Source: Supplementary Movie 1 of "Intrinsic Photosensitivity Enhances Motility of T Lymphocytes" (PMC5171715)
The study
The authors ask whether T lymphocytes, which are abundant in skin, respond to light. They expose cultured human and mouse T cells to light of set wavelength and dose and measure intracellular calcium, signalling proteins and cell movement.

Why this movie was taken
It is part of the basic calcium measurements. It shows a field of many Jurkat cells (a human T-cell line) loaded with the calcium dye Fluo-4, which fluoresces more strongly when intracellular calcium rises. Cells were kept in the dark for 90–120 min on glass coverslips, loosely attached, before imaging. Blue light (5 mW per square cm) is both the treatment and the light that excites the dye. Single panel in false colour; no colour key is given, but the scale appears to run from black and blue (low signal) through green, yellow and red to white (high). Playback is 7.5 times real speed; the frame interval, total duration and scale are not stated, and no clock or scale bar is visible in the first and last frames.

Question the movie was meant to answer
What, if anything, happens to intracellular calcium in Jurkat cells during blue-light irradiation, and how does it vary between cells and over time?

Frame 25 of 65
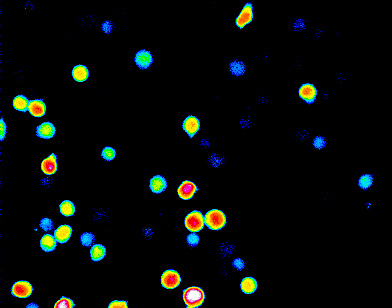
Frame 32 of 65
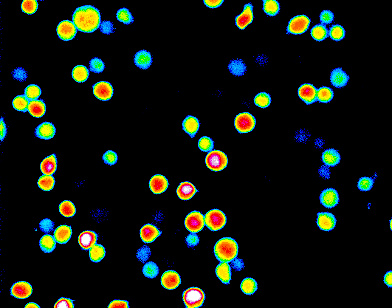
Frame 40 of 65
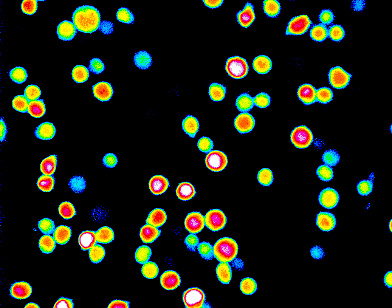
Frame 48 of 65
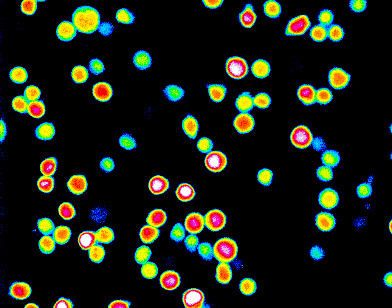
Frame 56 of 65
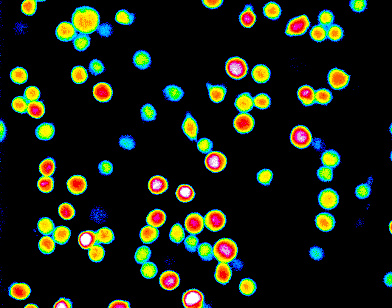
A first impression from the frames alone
Polarised cells lose their tails during the calcium plateau, long after the upstroke. Seen: at least four responders carry a pointed tip when they first become visible (upper edge by frame 21, left-hand and central by frame 24, a second central cell by frame 28). The tips shorten or vanish at different times: the first central cell by about frame 41, the second central cell and the left-hand cell around frames 48-57, and the upper-edge cell is mostly rounded by about frame 63. Calcium is already high well before the rounding. Established: a sustained calcium rise can act as a stop signal that rounds and arrests polarised T cells. Inference: blue light may first dismantle uropod-like polarity, with a lag set by actomyosin or ERM proteins rather than by the calcium upstroke. This contrasts with the one cell that elongates. Cooling of dim margins below the display threshold could mimic tip loss, but the cells stay bright at this stage.

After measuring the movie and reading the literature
A few lit T cells lose their tails
During blue light, 2 of about 60 tracked T cells clearly pull in a pointed tip well after their calcium rises (one of them beside touching neighbours), while others keep or grow tips and the field as a whole does not round up, so this is best read as mixed shape change and not a shown effect of light.

The first reader proposed that polarised Jurkat cells lose their tails during the light-evoked calcium plateau. The tests that would tie this to light or calcium (a dark control, shapes before the upstroke or in silent cells, a membrane label) cannot be run here. What can be tested is whether tips shorten, and in how many cells.

One named cell does what was described. The left-hand cell holds a pointed tip for about 20 frames after lighting up, then draws it in from about 5.9 to 2.5 pixels, and from 5.5 to 2.1 at a brighter contour, at nearly constant brightness. The first central cell loses 1-2 pixels, above the 0.35-pixel noise, but brightens meanwhile. The second central cell has no such tip at first. The upper-edge cell rounds its body, yet keeps its dim tip (6.4 to 6.3 pixels), which shortens only at the brighter contour.

Across the field there is no net change. Among 61 responders median tip length is 2.12 pixels early and 2.13 late; among 57 at the brighter contour it is 1.92 and 1.85. Of cells tailed when they lit up, 3 of 12 clearly shorten at the low contour and 1 lengthens; at the high contour 4 of 8 shorten and none lengthen. Only two cells shorten clearly at both contours, one of them among touching neighbours; one elongates at both. The evidence therefore leans slightly toward loss among tailed cells, but selecting long cells favours later shortening, and the numbers are small.

The paper's other two movies show round cells extending processes after light, some later withdrawn. They lack a tailed starting cell, so they cannot test the claim strictly.

The best account is unsynchronised protrusion and retraction in loosely attached cells. A calcium stop signal in one or a few cells remains possible, and outline effects contribute to some measurements. The cause, the actomyosin or ERM mechanism and the identity of the tips as uropods are untested.

The source paper reports light-altered shape as extension, and greater motility, in its text and Figs. 1a and 5; the remaining main figures concern signalling and calcium. Calcium-linked stopping and rounding, and uropod loss after receptor signalling, are already published. What is left as new is two retracting cells in about sixty, without a control. Interest is low unless it repeats with a membrane label and a dark control.

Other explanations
1. Calcium stop signal rounding polarised cells after a lag (about 15%). For: left cell and upper-edge body round 10-25 frames after onset; the high-contour counts above; calcium STOP signal and rounding are established (PMC5747518). Against: no field-wide shift; top-right and upper-central cells keep or extend tips at similar display calcium.
2. Display, threshold, halo or watershed effect as the whole account (about 8%; a likely contributor). For: upper-edge result depends on contour; at the high contour tip change correlates negatively with brightening (rho -0.29, p=0.03), as if bodies swell over tips; (155,218) and (222,272) touch neighbours, so splitting can alter their tips. Against: no such correlation at the low contour (rho -0.09, p=0.50); the left cell loses 3.4 px at both contours at constant brightness (though its lower neighbour touches it, touch fraction 0.14, the tip is on the far side).
3. Loose attachment: tilting, sliding or detaching (about 5%). For: cells 'loosely adhered', 2-3 px drift. Against: left tip keeps angle 49-72 degrees for most of its shortening, which does not exclude tilt.
4. Phototoxic rounding (about 2%). For: blue light makes H2O2 in these cells. Against: no field-wide rounding.

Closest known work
Nearest: PMC5747518 (opened, keyword passages). It describes T-cell-receptor calcium as a STOP signal, cites Negulescu 1996 for immobilisation and rounding on antigen-presenting cells and Donnadieu 1994 for shape and calcium sequences, and links calcium transients to pauses. Same: raised calcium with loss of motile form. Differs: migrating cells, antigen or Orai1, no light. The 1990s papers were not opened.
PMC2928276 (opened, keyword passages): receptor activation leaves cells without a uropod and with multiple lamellipodia, through Rac and less ERM phosphorylation. Same: signalling removes the tail. Differs: antibody trigger, migrating T cells.
PMC5171715 (source, opened): same cells and light, but reports extension and more motility.
PMC8718804 (not opened, search abstract only): low blue light alters PC3 cell motility.
Left as new: only that 2 of about 60 blue-lit Jurkat cells retract a tip at both contours, with cause untested.

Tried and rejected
A single contour was rejected because the upper-edge cell gives different answers at the two contours, as do (215,93) (2.4 to 6.3 low, 2.3 to 2.2 high) and (88,239) (2.0 to 7.8 low, 1.3 to 2.0 high), so those two low-contour 'gains' are not counted as firm growth. (88,239) and (65,31) also touch neighbours. A check failed on a segmentation error and the population part of a check returned no cells through an indexing bug; both were rerun. Pre-onset shape and silent cells could not be measured. Frame interval is not stated: median onset frame 29 against about 110 s read from Fig. 2b at 4.7 mW suggests about 4 s per frame, a rough inference. Frame differences show no exact repeats or obvious splice.

